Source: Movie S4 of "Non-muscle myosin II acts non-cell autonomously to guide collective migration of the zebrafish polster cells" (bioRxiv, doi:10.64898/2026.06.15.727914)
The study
The authors ask what NMII does in the collective migration of the polster, a group of about two hundred anterior axial mesendoderm cells that moves from the embryonic organizer towards the animal pole during gastrulation. They inhibit NMII, transplant cells and image myosin and actin in living embryos.

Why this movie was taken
To look at NMII in and around the polster in an intact, untreated embryo. The embryo is Tg(actb2:myl12.1-EGFP) at early gastrulation (65% epiboly in the matching figure), expressing GFP-tagged NMII regulatory light chain ubiquitously (grey; brighter means more signal). Two-photon imaging, 2 µm z-step, stacks every 2 min. Single panel: one part goes through the z-stack (depth, not time), and a later part is a time-lapse in which a red arrowhead marks the polster's leading edge. Some frames are labelled as maximum projections. No polster-specific marker; the polster was identified as the anterior-most cluster of cells migrating towards the animal pole. Scale bar 30 µm.

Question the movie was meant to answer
How is NMII distributed in and around the polster at tissue scale?

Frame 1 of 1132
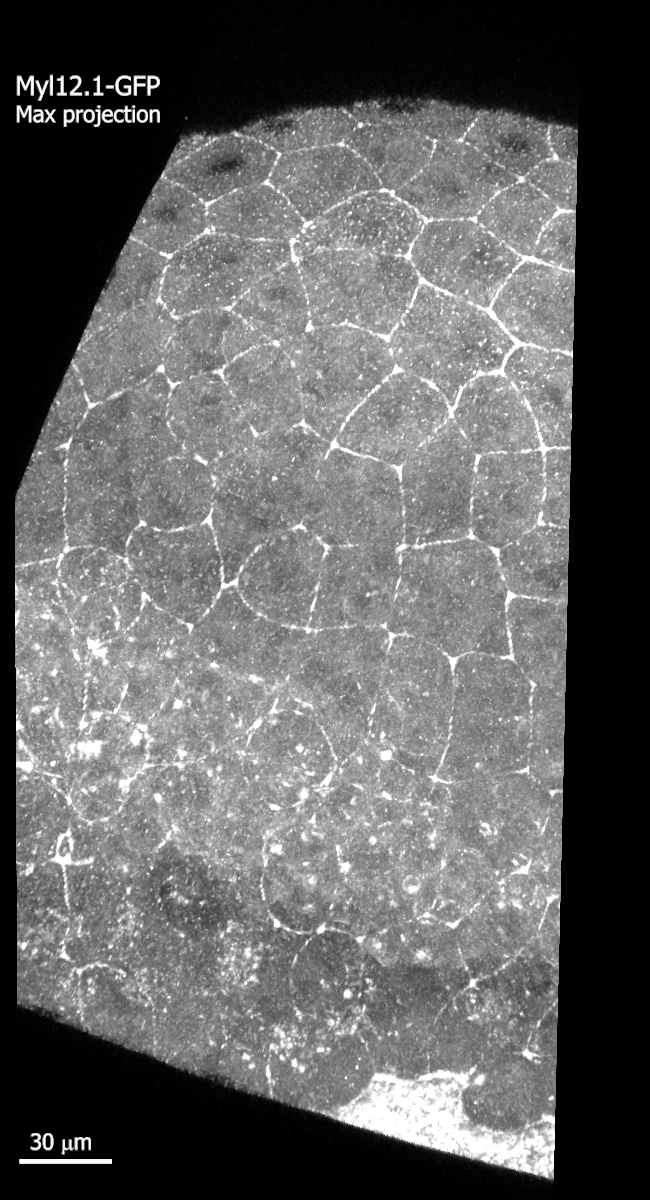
Non-muscle myosin II pulls on actin filaments to tension cell cortices and junctions, and its regulatory light chain, here Myl12.1-GFP, reports where the motor is, though not whether it is phosphorylated and active. At 65% epiboly the embryo is layered: a thin epithelial enveloping layer (EVL) covers the deep cells, which lie over the yolk cell. Among the deep cells, the polster migrates beneath the ectoderm toward the animal pole, as the front of the axial mesendoderm. The movie asks whether myosin is distinctive in this group, at its leading edge or in the surrounding tissue.

In this projection the EVL dominates. Its broad cells, roughly 30–40 µm across, carry myosin along their shared borders and most strongly where three cells meet, with sparser puncta across their surfaces. This fits an epithelium under tension, with junctional actomyosin linked from cell to cell, although tension itself is not measured. Toward one end of the field, coarser myosin-rich foci and short bright segments crowd between and beneath the EVL outlines, probably cortical myosin in deep cells, possibly including the polster. The projection collapses the layers, so the polster cannot yet be identified; the z-stack should separate them. The intense patch at the margin may be yolk.

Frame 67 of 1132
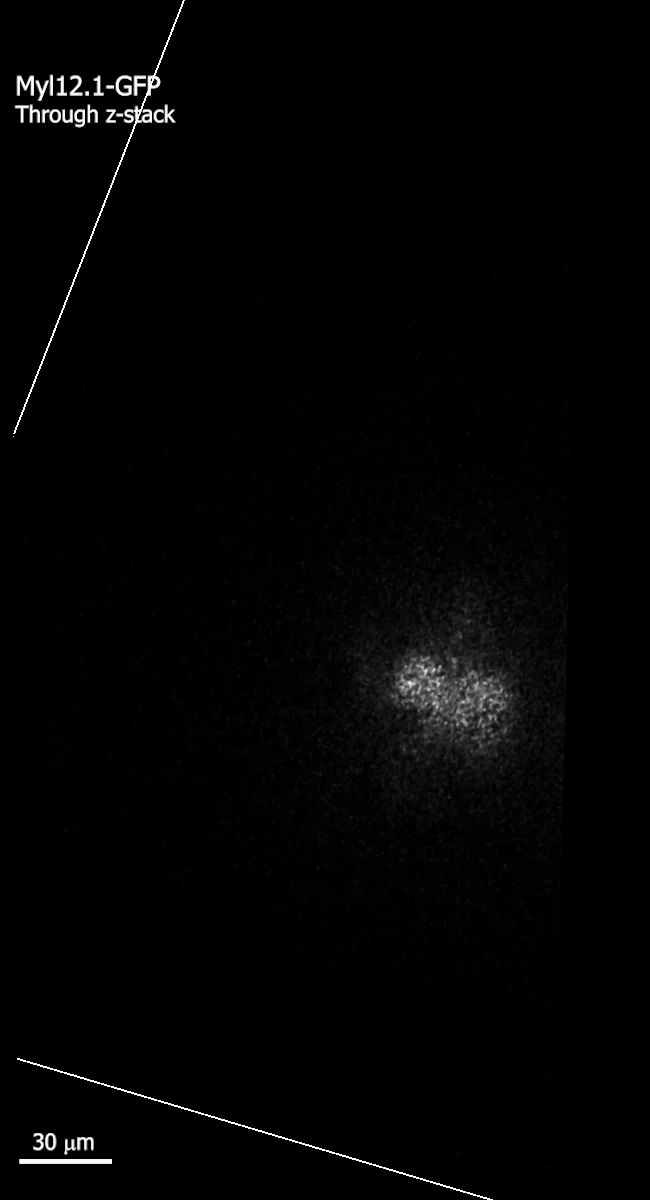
The embryo has not lost its myosin: the view has switched from the projection to single optical planes, so the near-total darkness reflects depth, not time. This first plane probably just grazes the outermost point of the curved embryo, where only the EVL reaches into focus, while everything else lies below it.

Two adjoining grainy patches of Myl12.1-GFP, each roughly 15–20 µm across, sit where the projection showed two neighbouring EVL cells on either side of a shared border. They are probably the apical caps of those cells, bulging slightly so that their surfaces are met before the junction between them. The caps carry diffuse, granular signal without the sharp junctional lines, as expected if the plane catches apical cortex and cytoplasm above the junctional actomyosin. Deeper planes should confirm this by opening into a ring of EVL borders. Neither deep cells nor the polster can be seen yet.

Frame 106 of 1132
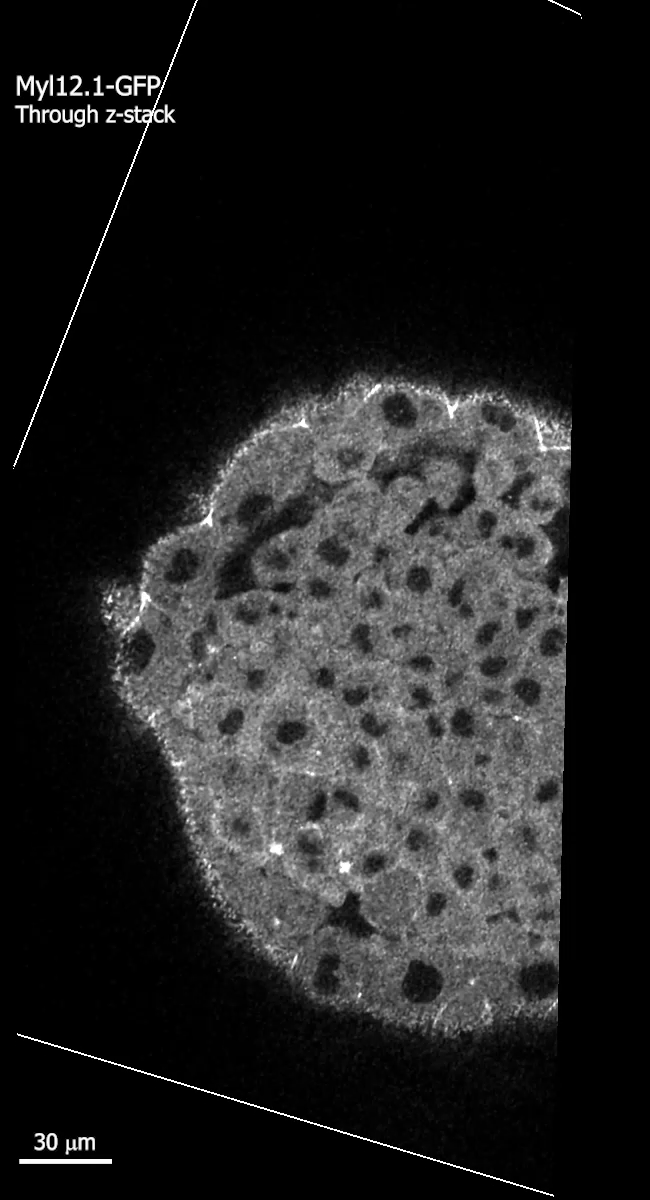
The optical section has moved inward rather than the tissue changing. It passes through the EVL into the deep cells and shows that myosin is organised differently in the two layers. The earlier reading of the first patches holds: just beneath the granular apical caps, the EVL cells met at sharp, myosin-rich junctions, strongest at three-cell vertices. Deeper still, their nuclei appeared as dark discs that exclude Myl12.1-GFP.

The EVL now forms a rim with a grainy outer surface and short bright junctional wedges, as expected for an apical actomyosin belt. Inside it, smaller, tightly packed deep cells hold mostly diffuse cytoplasmic myosin, with faint cortices, scattered puncta and two intense foci. The foci could be cytokinetic remnants or local contractile patches; one plane cannot tell. Irregular dark clefts beneath the EVL are probably fluid-filled interstitial space. At this depth the deep cells are probably ectoderm, and no group yet stands out as polster.

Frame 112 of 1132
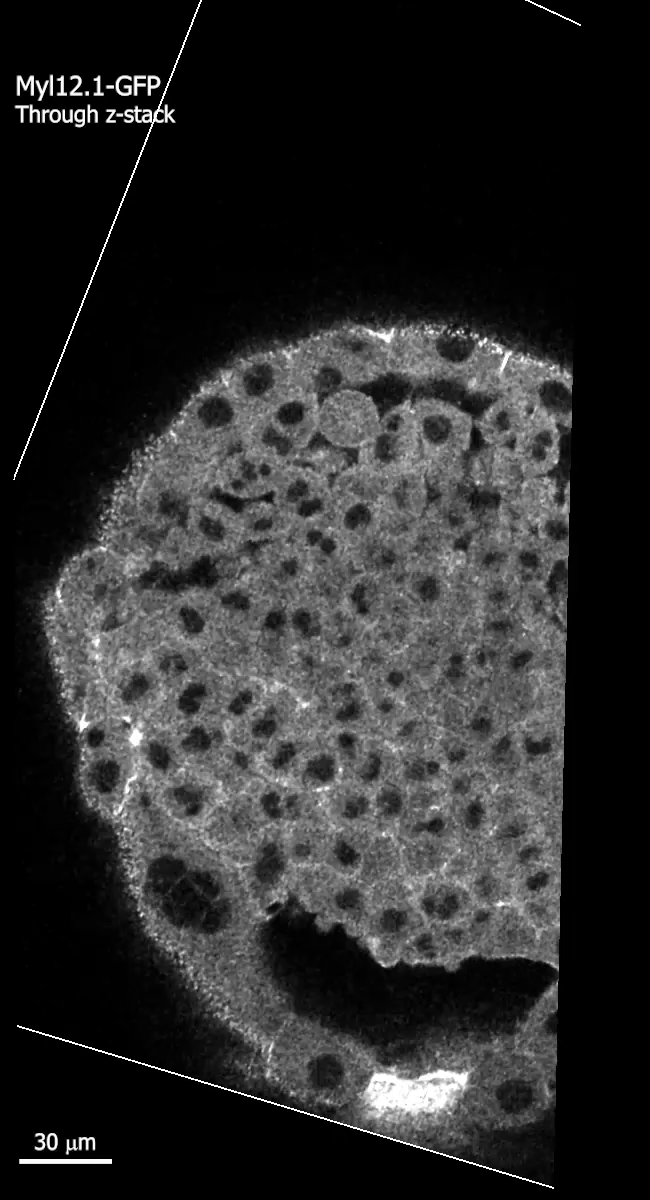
The section moves deeper into the embryo, so the differences here are between tissue levels rather than changes over time. Deep cells stay packed, but along one flank they part from the EVL: the small gap seen earlier opens into a broad space, probably interstitial fluid. Their free surfaces bulge into it in rounded lobes edged with Myl12.1-GFP; a single section cannot show whether these are active blebs. Cortices on that side carry a faint myosin network with a few brighter contacts, stronger than in the opposite half, where cytoplasmic signal dominates. A rounded deep cell without a nuclear shadow is probably in mitosis. One EVL cell holds a large, lobed dark area, perhaps clustered or polyploid nuclei.

The earlier foci soon left the section, so they are shallow, local structures. The saturated patch sits among nucleated EVL cells, which weakens the earlier yolk reading; its identity is unclear. The polster still cannot be identified.

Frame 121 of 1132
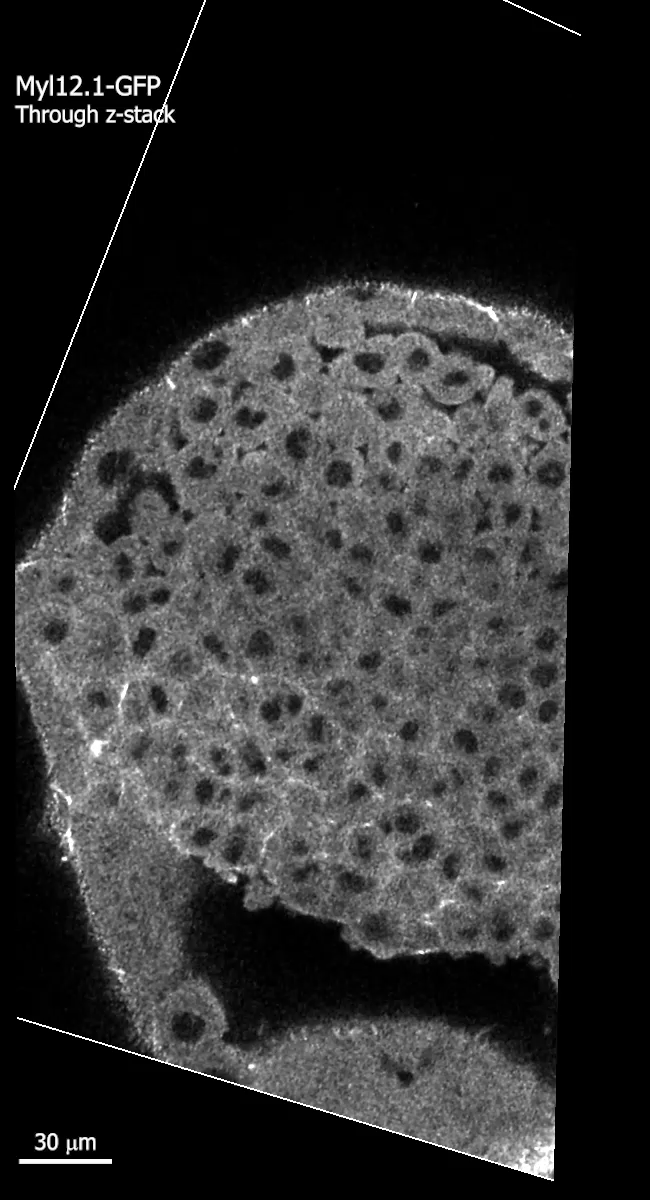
The section keeps descending, so this is still depth rather than time, and it now shows what faces the deep cells across the fluid space. A broad, smooth body bounds the far side, about 100 µm across, with no internal junctions, one small irregular nuclear-like shadow and short myosin-rich marks along its edge. It is too large for one EVL cell and is probably yolk syncytial layer cytoplasm. The saturated patch recedes outward over it, so my weakening of the yolk reading looks premature: the patch may be cortical actomyosin of the yolk cell near the EVL margin. An isolated rounded cell under the EVL edge could be a stray deep cell or a dorsal forerunner cell.

Deep cells along the fluid space, and well into that half of the tissue, keep a patchy cortical myosin network at contacts, while those on the opposite side remain mostly diffuse. Because this contrast persists through several planes, it is probably regional. It may include mesendoderm, but the polster still cannot be delimited.

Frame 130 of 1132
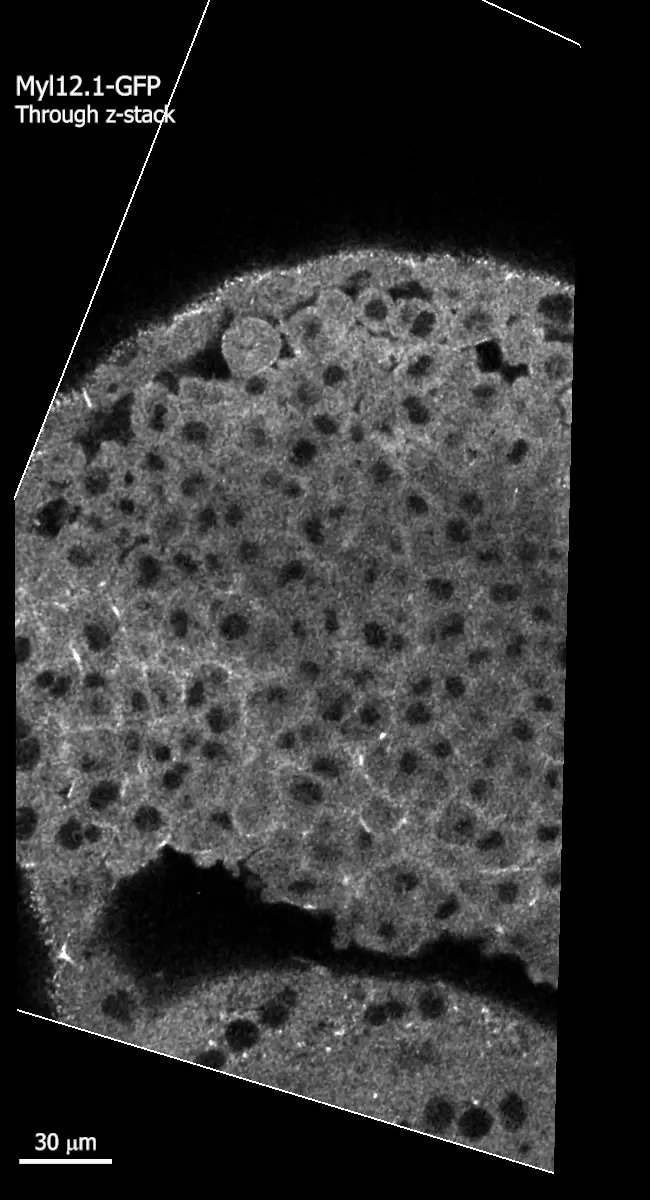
The section descends further, still depth rather than time, and shows that the smooth body across the fluid space is very probably the yolk syncytial layer. One continuous cytoplasm runs through it with no visible cell borders, as expected for a syncytium. It now contains several dark bodies about 6–12 µm wide that exclude Myl12.1-GFP. Some may be syncytial nuclei, but most are darker than the nuclei of the deep cells, so yolk globules are as likely. Its myosin is mostly diffuse, with scattered puncta that first appear near its surface. The saturated patch has left the section, which supports a superficial structure at the yolk cell's surface.

This gives the tissue a probable orientation: the deep cells facing the syncytium are on the blastoderm's marginal side, with the animal pole away from it. Their patchy cortical myosin continues on this side, while cells farther off remain mostly diffuse. That suits mesendoderm near its origin, but position alone cannot identify polster.

Under the EVL, a rounded cell roughly 20 µm wide without a nuclear shadow is probably mitotic.

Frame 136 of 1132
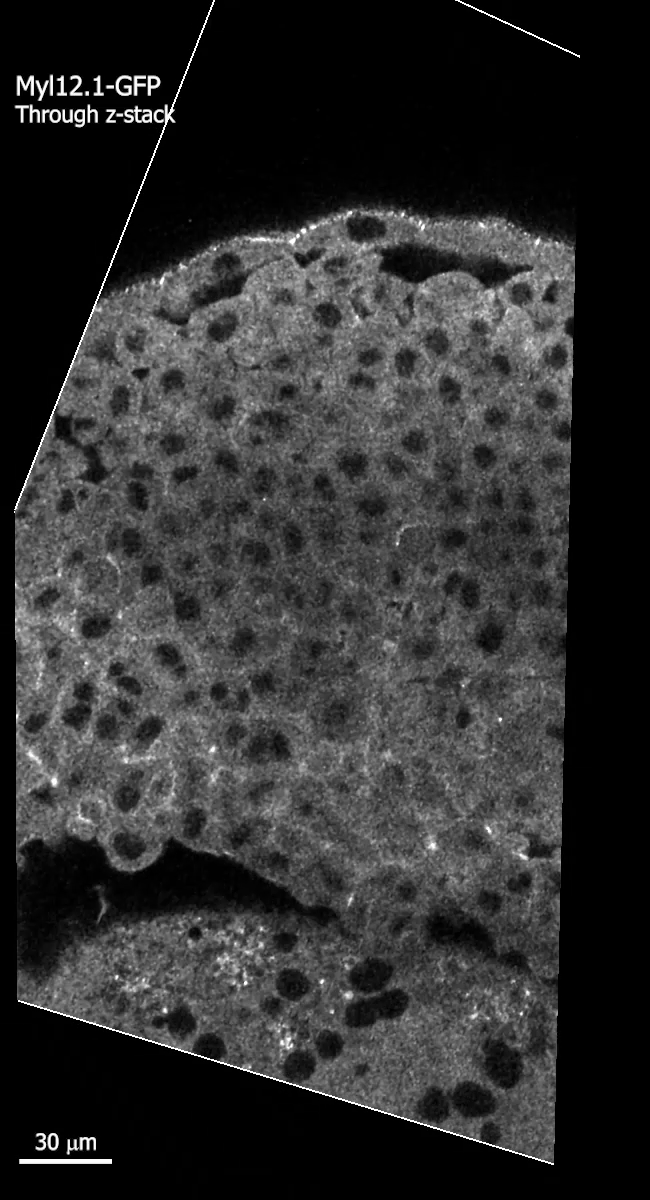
The section descends further, still depth rather than time, into the yolk syncytial layer's interior, where Myl12.1-GFP gathers into clusters of puncta between dark inclusions. These may be cytoplasmic myosin assemblies or bright vesicles. The inclusions now range from a few to over 10 µm, and many are rounder and darker than deep-cell nuclei. Some are therefore probably yolk globules, and the lack of internal borders remains the better evidence for a syncytium.

The fluid space narrows where deep cells approach or touch the yolk cell. One cell facing it shows a nucleus inside a smooth, myosin-edged bulge, so this lobe is a protruding cell body rather than a bleb. A thin curved strand in the space could be part of a protrusion or a membrane fold.

Cortical myosin stays patchy in marginal deep cells, especially on one side, and mostly diffuse farther away. The polster still has no distinguishable boundary.

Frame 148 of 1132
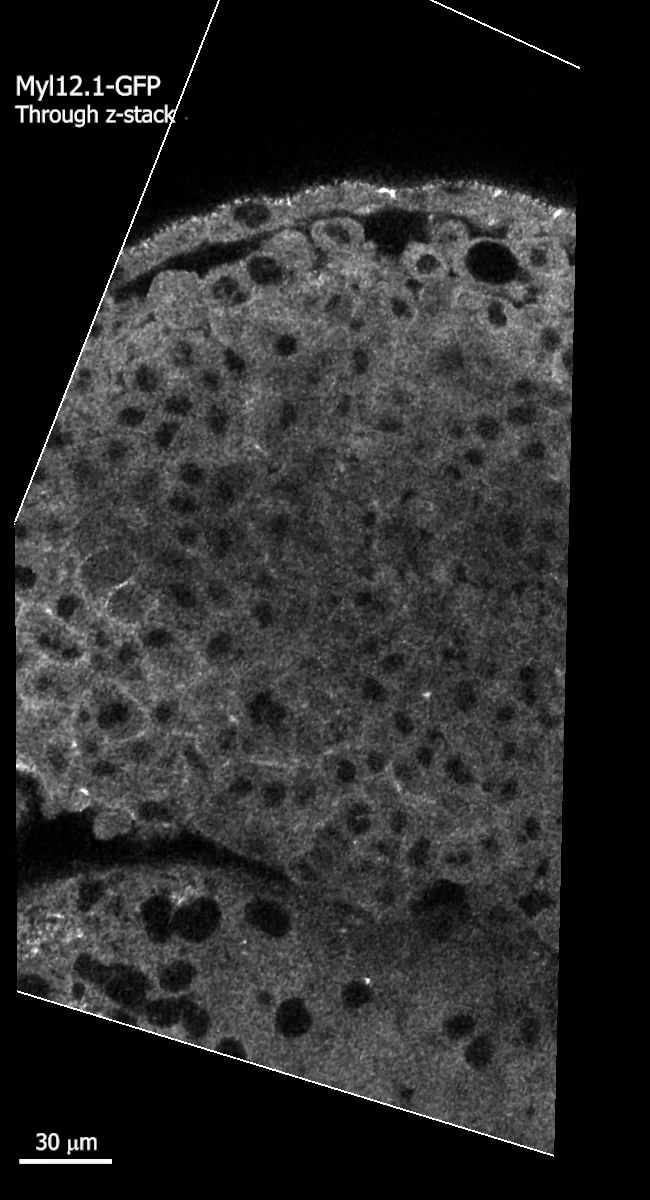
The section goes deeper still, and the deep cells keep the same split: marginal cells on one flank retain myosin at their cortices and contacts, while those beneath the EVL stay mostly diffuse. Several deep cells round up into a fluid space under the EVL, yet their free surfaces carry little extra Myl12.1-GFP, so exposure to fluid alone does not explain the cortical myosin elsewhere.

In the marginal flank, an intense focus where several cells meet lasts only a few planes, and two rounded cells share a sharp myosin-lined contact, possibly recently divided sisters. A curved strand mid-tissue shifts through successive planes before leaving the section, as expected for the curved cortex of one cell. New linear myosin segments run roughly parallel to the yolk surface; these might mark an ectoderm–mesendoderm interface, but could simply be aligned contacts.

A dark, smooth compartment about 16 µm wide in a deep cell is larger than neighbouring nuclei, perhaps a vacuole or yolk inclusion. The polster remains undefined.

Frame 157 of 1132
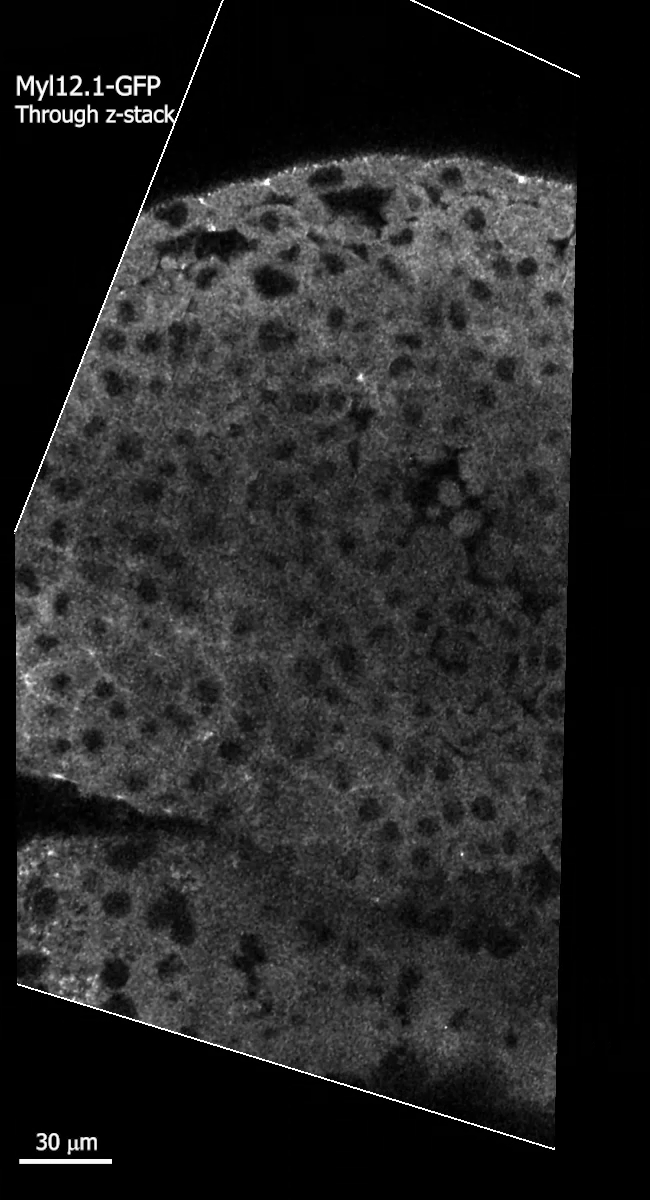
Deeper inside the embryo, the deep-cell mass is less uniformly packed than it appeared: still with depth rather than time, interstitial gaps open within it, mainly on the side opposite the myosin-rich marginal flank. One gap, roughly 20 µm across, contains rounded profiles under 10 µm wide without nuclear shadows, probably cell protrusions or the tips of cells. Their edges show no strong Myl12.1-GFP enrichment, again suggesting that a free surface alone does not recruit much myosin.

In the marginal flank, myosin still marks cell contacts and collects in bright foci along the surface facing the yolk cell, which becomes smoother as the lobes leave the section. This could reflect mesendoderm with a more contractile cortex, though signal also dims with depth and weakens comparisons of diffuse levels. The linear segments mostly disappear within a few planes, leaving only short stretches, so they do not support a continuous ectoderm–mesendoderm interface. Polster identity remains unresolved.

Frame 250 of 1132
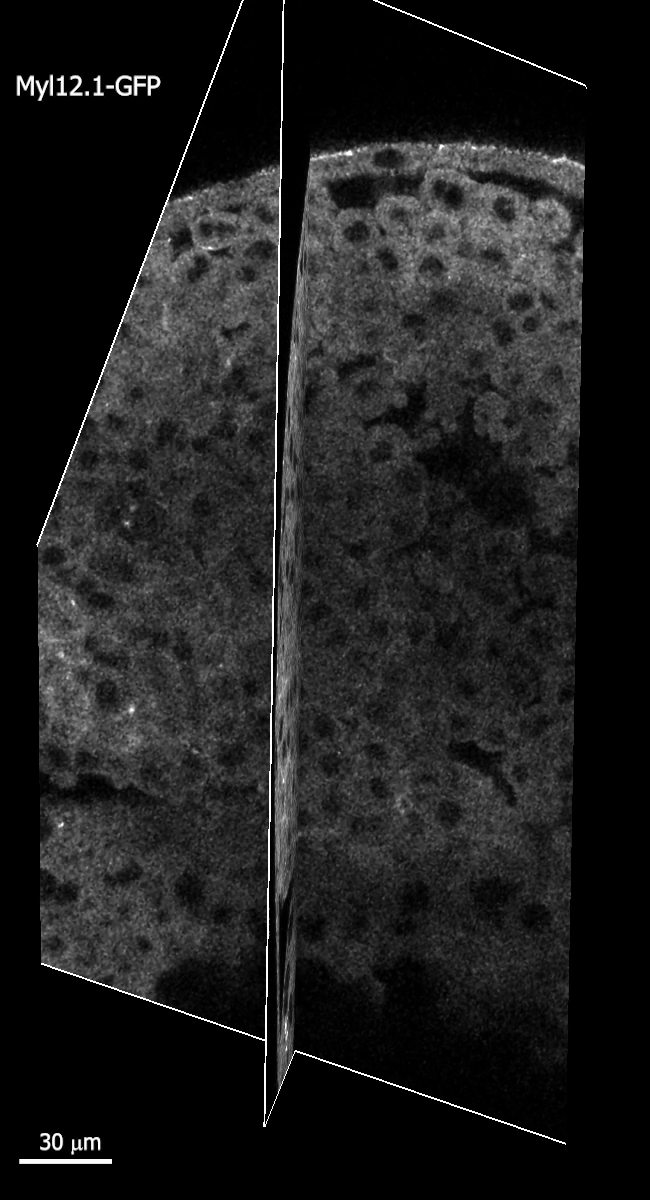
The embryo itself does not change here: the scan reaches a last, deeper plane and stays on it while an orthogonal section starts to cut through the volume, still almost edge-on and unreadable.

In this deep plane, a thin EVL keeps a sharp myosin line along its outer surface, above nucleated deep cells that round up into fluid clefts. Interstitial fluid widens into an irregular space about 40 µm across within the deep-cell mass, and the cells lining it show little added Myl12.1-GFP. One cell under the EVL does carry a bright cortical arc beside a cleft, so free surfaces sometimes hold myosin. The marginal flank keeps a few foci and short segments, but its contact network has faded, perhaps through depth-related signal loss.

Beyond the syncytial cytoplasm, large signal-free areas are probably yolk, supporting the syncytial-layer reading. The orthogonal view should show whether the myosin-rich flank forms a separate layer beneath ectoderm, as polster would.

